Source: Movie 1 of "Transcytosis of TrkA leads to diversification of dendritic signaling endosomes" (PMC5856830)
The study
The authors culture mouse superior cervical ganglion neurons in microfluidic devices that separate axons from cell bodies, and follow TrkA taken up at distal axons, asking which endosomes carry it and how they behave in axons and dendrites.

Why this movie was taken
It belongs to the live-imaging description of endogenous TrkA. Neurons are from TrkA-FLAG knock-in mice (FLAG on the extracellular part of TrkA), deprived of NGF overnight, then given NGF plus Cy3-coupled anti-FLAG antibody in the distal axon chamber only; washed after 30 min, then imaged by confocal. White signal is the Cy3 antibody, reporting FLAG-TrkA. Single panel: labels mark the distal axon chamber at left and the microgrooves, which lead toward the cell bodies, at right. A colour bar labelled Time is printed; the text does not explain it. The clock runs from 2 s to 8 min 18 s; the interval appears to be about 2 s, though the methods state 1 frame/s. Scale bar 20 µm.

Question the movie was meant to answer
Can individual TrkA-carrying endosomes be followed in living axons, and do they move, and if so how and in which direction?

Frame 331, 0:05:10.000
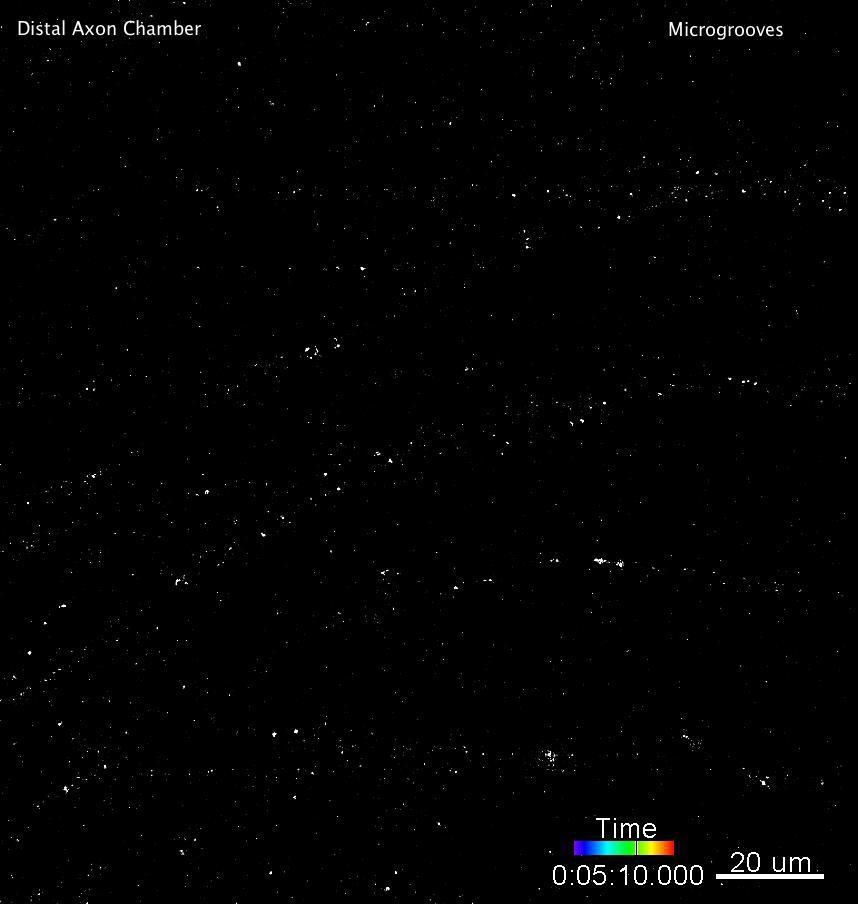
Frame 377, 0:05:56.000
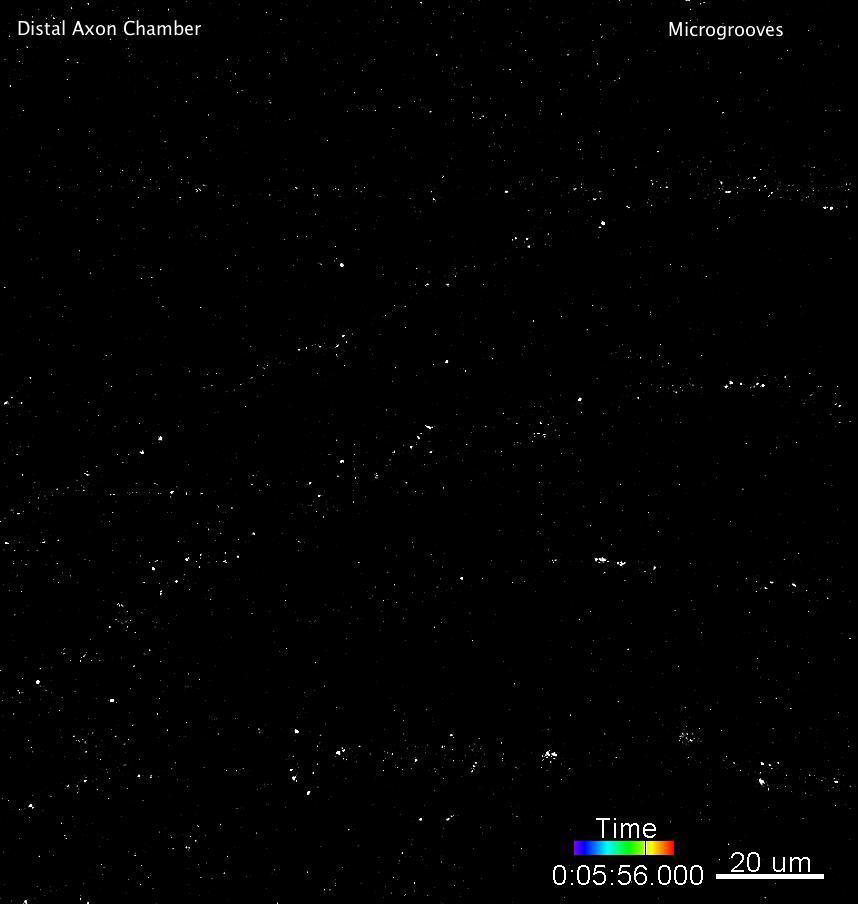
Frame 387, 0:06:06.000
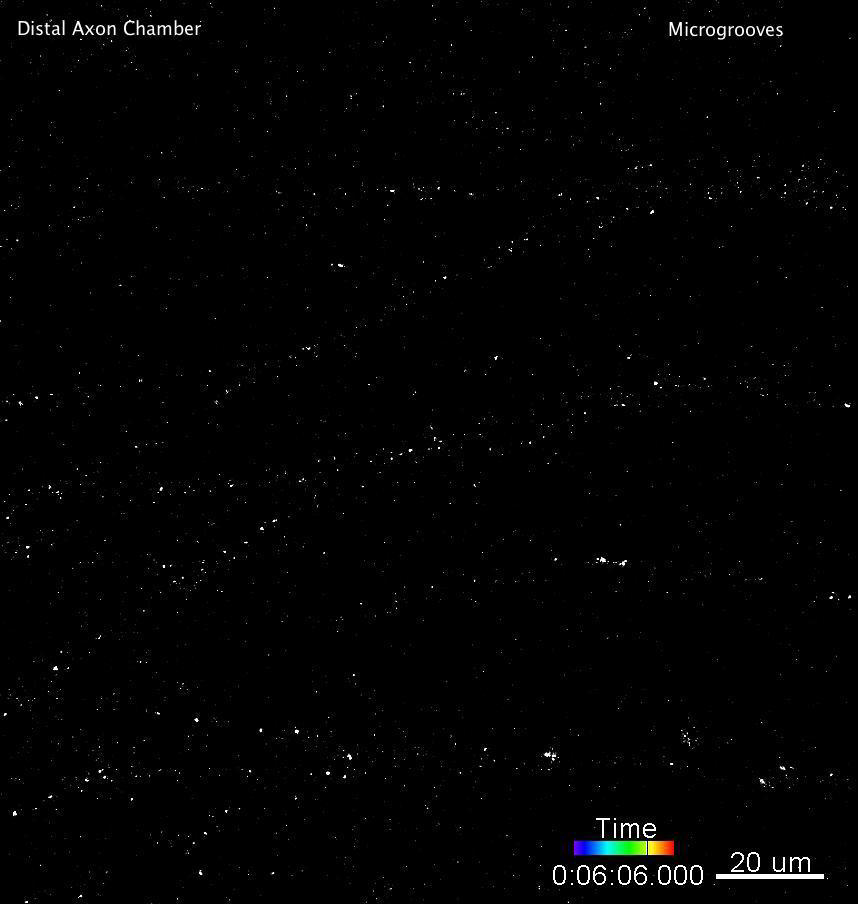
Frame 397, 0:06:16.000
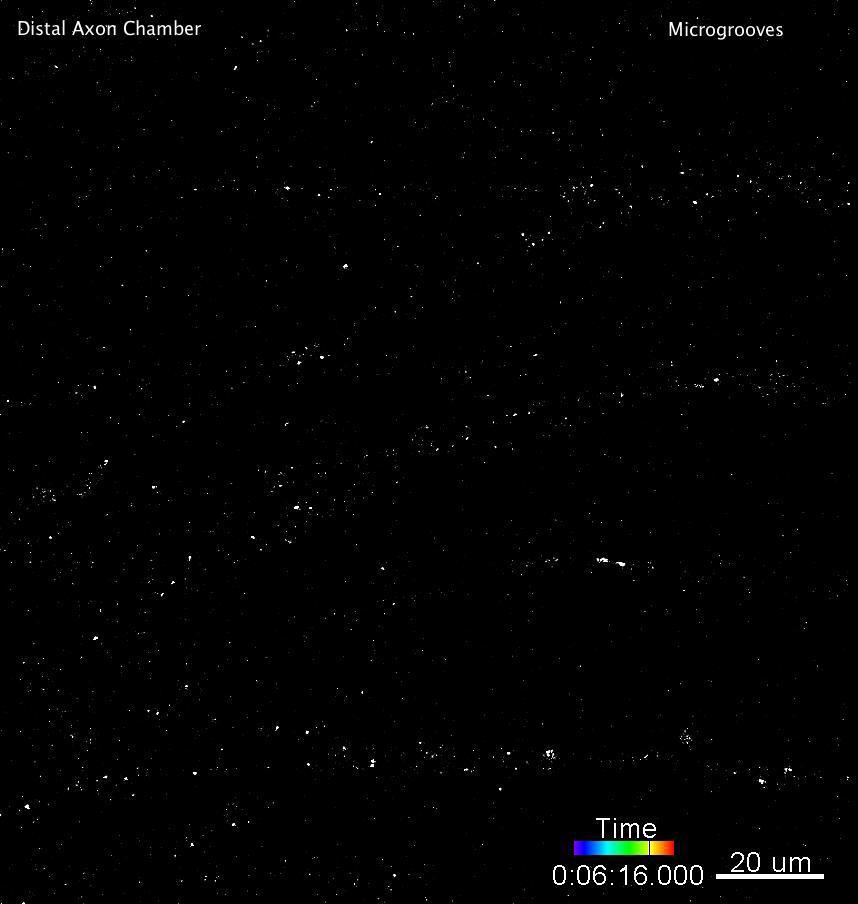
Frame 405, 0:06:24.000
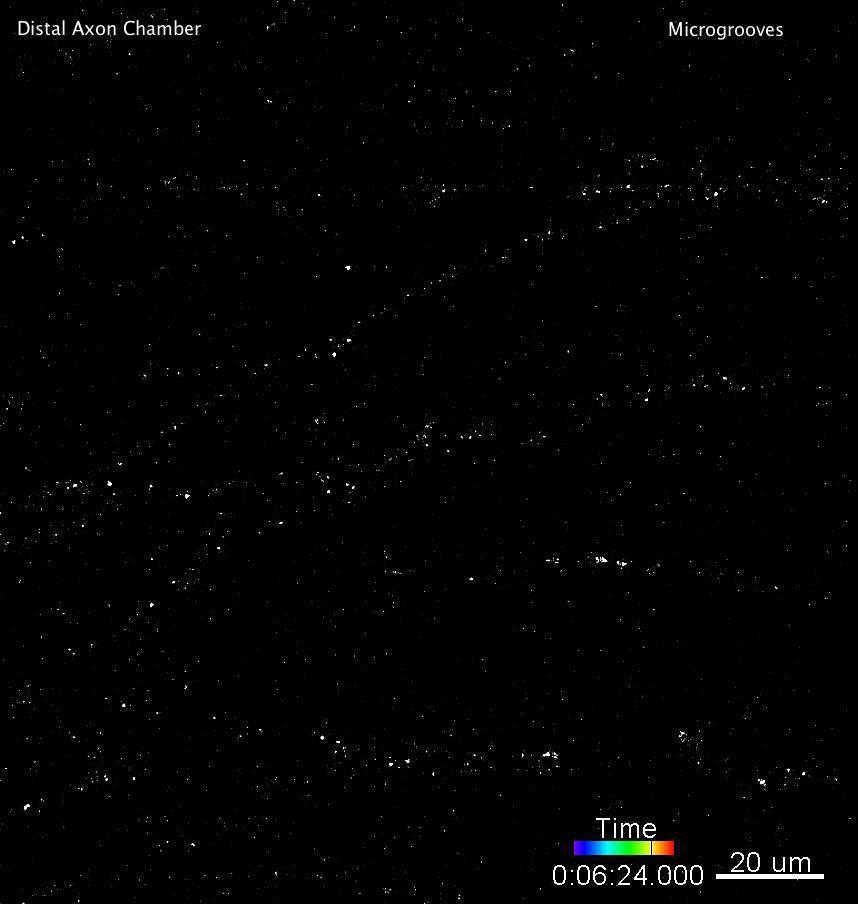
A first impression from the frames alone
Distally labelled TrkA makes a long, fast anterograde run. Seen: one bright punctum emerges from the microgroove side at about 5:26 and runs roughly 100 µm outward by about 6:21. It averages near 1.9 µm/s and ends near 2.7 µm/s, faster than the retrograde carriers followed here, and goes past a parked punctum. Established: antibody was given only to distal axons, so this label probably entered there and first travelled inward. Inference: a retrograde endosome turned round beyond the field, or distal TrkA was sorted into a fast kinesin-driven recycling carrier. A survival-signalling endosome is expected to run the other way, and this speed and persistence look like a distinct transport mode rather than motor tug-of-war noise.

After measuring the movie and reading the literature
One labelled TrkA carrier runs fast outward
In one axon, one bright spot of labelled NGF receptor runs about 111 µm outward in 58 s while most carriers move inward; outward movement is a known minority behaviour that the paper counts, but this long run is not described in what I read of it.

Tests that would decide the cause could not be run: the start is not seen to turn, there is one channel, no motor or Rab marker, no leak check for this culture, and the other 3 movies show the cell-body chamber.

Antibody was fed only to distal axons, so labelled TrkA should mostly head right, toward the cell bodies. It does: seven hand-drawn, overlapping axon paths gave 227 retrograde and 24 anterograde segments above a shuffled-frame null. Of the 24, 11 lie at the slowest speed tested and 10 are fast; 4 of those 10 are the run studied here, and only one other is clear.

On 1 of the 7 paths one spot runs outward. It was linked in 59 of 59 frames, 346-404, for 110.7 µm at 1.91 µm/s, reaching 2.83 µm/s in the last 10 frames. That tracker was seeded at the start and barred from moving backward, so the independent evidence is the kymograph, which shows one line, and a line filter scoring 1.9-2.3 against a null maximum of 1.22. It passes a parked spot in a separate lane. A simpler linker failed at both ends.

The reader's observation and speeds hold, with one correction. The spot does not visibly come in from the groove edge; it is first seen about 14 µm inside the field, in a crowded bundle. An apparent turn came from overlapping lanes.

The interpretation is partly supported. Seen: persistent outward movement of one labelled spot. Untested: kinesin, an earlier inward trip, recycling identity, arrival at the tip. A separate transport mode is not shown. The mean speed lies below the 90th percentile of 31 retrograde segments in the same axon; the fastest window (2.96 µm/s) exceeds all 31 but only equals the pooled retrograde maximum. Local uptake of residual surface antibody remains open, since live cultures had a PBS wash. Leakage and an opposite-facing axon also remain open.

The paper counts the class: Figure 6B has a minority of anterograde axonal events and Figure 3A has red traces. I found no axonal anterograde speed and the movie legend mentions only retrograde movement. I did not view Figures 1, 2, 4, 5, 7 or Supplementary Figure 1.

The nearest opened paper reports a 1.84 µm/s anterograde component in ~2.5% of Rab5 endosome events, and some fast, processive outward TrkB carriers. What is left as new is the length of one run of endogenous TrkA: a new case of a known kind.

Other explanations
1. Several spots joined into one track: under 5%. Against: one kymograph line and a separate lane from the parked spot. For: crowding at the start, a crossing with a retrograde track near frames 384-388, and a simpler linker that did go wrong.
2. Noise or display artefact: under 2%. Against: shuffle null, no repeated frames.
3. Antibody leaked cell-body-side and labelled TrkA there, now in the ordinary anterograde supply: about 10%. For: nothing in this field tests leakage. Against, weakly: label flux is strongly retrograde (227 v 24 segments).
4. Residual surface antibody taken up locally and carried outward without an earlier inward trip: about 10%. For: live cultures were washed with PBS; the acid wash is described for the fixed-cell assay; first appearance is inside the field. Against: nothing direct.
5. An axon in the bundle running the opposite way: about 5%. Against, weakly: other carriers along the same line go retrograde, but bundled axons are not resolved.

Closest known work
Nearest: PMC6385319 (opened): Rab5/APPL1 endosomes in hippocampal axons move both ways with retrograde bias; fast anterograde component 1.84 µm/s, ~2.5% of events; some anterograde TrkB-endosome movements 'fast and processive'. Same: speed, rarity, Trk cargo. Differs: GFP-TrkB in hippocampal neurons; displacements up to about 20 µm there. Left as new: only the ~111 µm length, in 1 run, of endogenous TrkA labelled from the distal axon.
PMC5856830 (source, opened): same assay; anterograde axonal endosomes counted (Fig 6B), no axonal anterograde speed or run length found.
PMC12872394 (opened): HcT-labelled signalling endosomes in motor neurons mostly retrograde in controls; TBK1 loss or Rab7 S72E raises anterograde transport. Differs: cell type, probe, perturbation.
PMC5811214 (opened, passages only): Flag-TrkA in sympathetic axons, retrograde; no anterograde run in the passages returned.
PMC9985603 (opened, passages only): fate of TrkA at the soma; no axonal anterograde run in passages returned.
PMC9008462: abstract only.

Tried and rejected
Greedy linker: wrong spots before frame 360, then jumped onto the parked spot after frame 394; it therefore failed to confirm either end. Waypoint tracker: several misses in frames 378-399 because guessed positions were off, and many single-frame peaks were not significant alone. The apparent turn (V) at frames 348-356 in the wide kymograph is not supported by y-resolved kymographs, which separate the lanes. Weak spot at x~785 flickers with no clear step at departure, so no parked source was shown. Matching Fig 3A to Movie 1 failed. Fast anterograde repeats: 4 of the 6 candidates beyond this run were barely above null and are not counted. Not run: shuffled null on the DP, brightness identity test (display saturates).

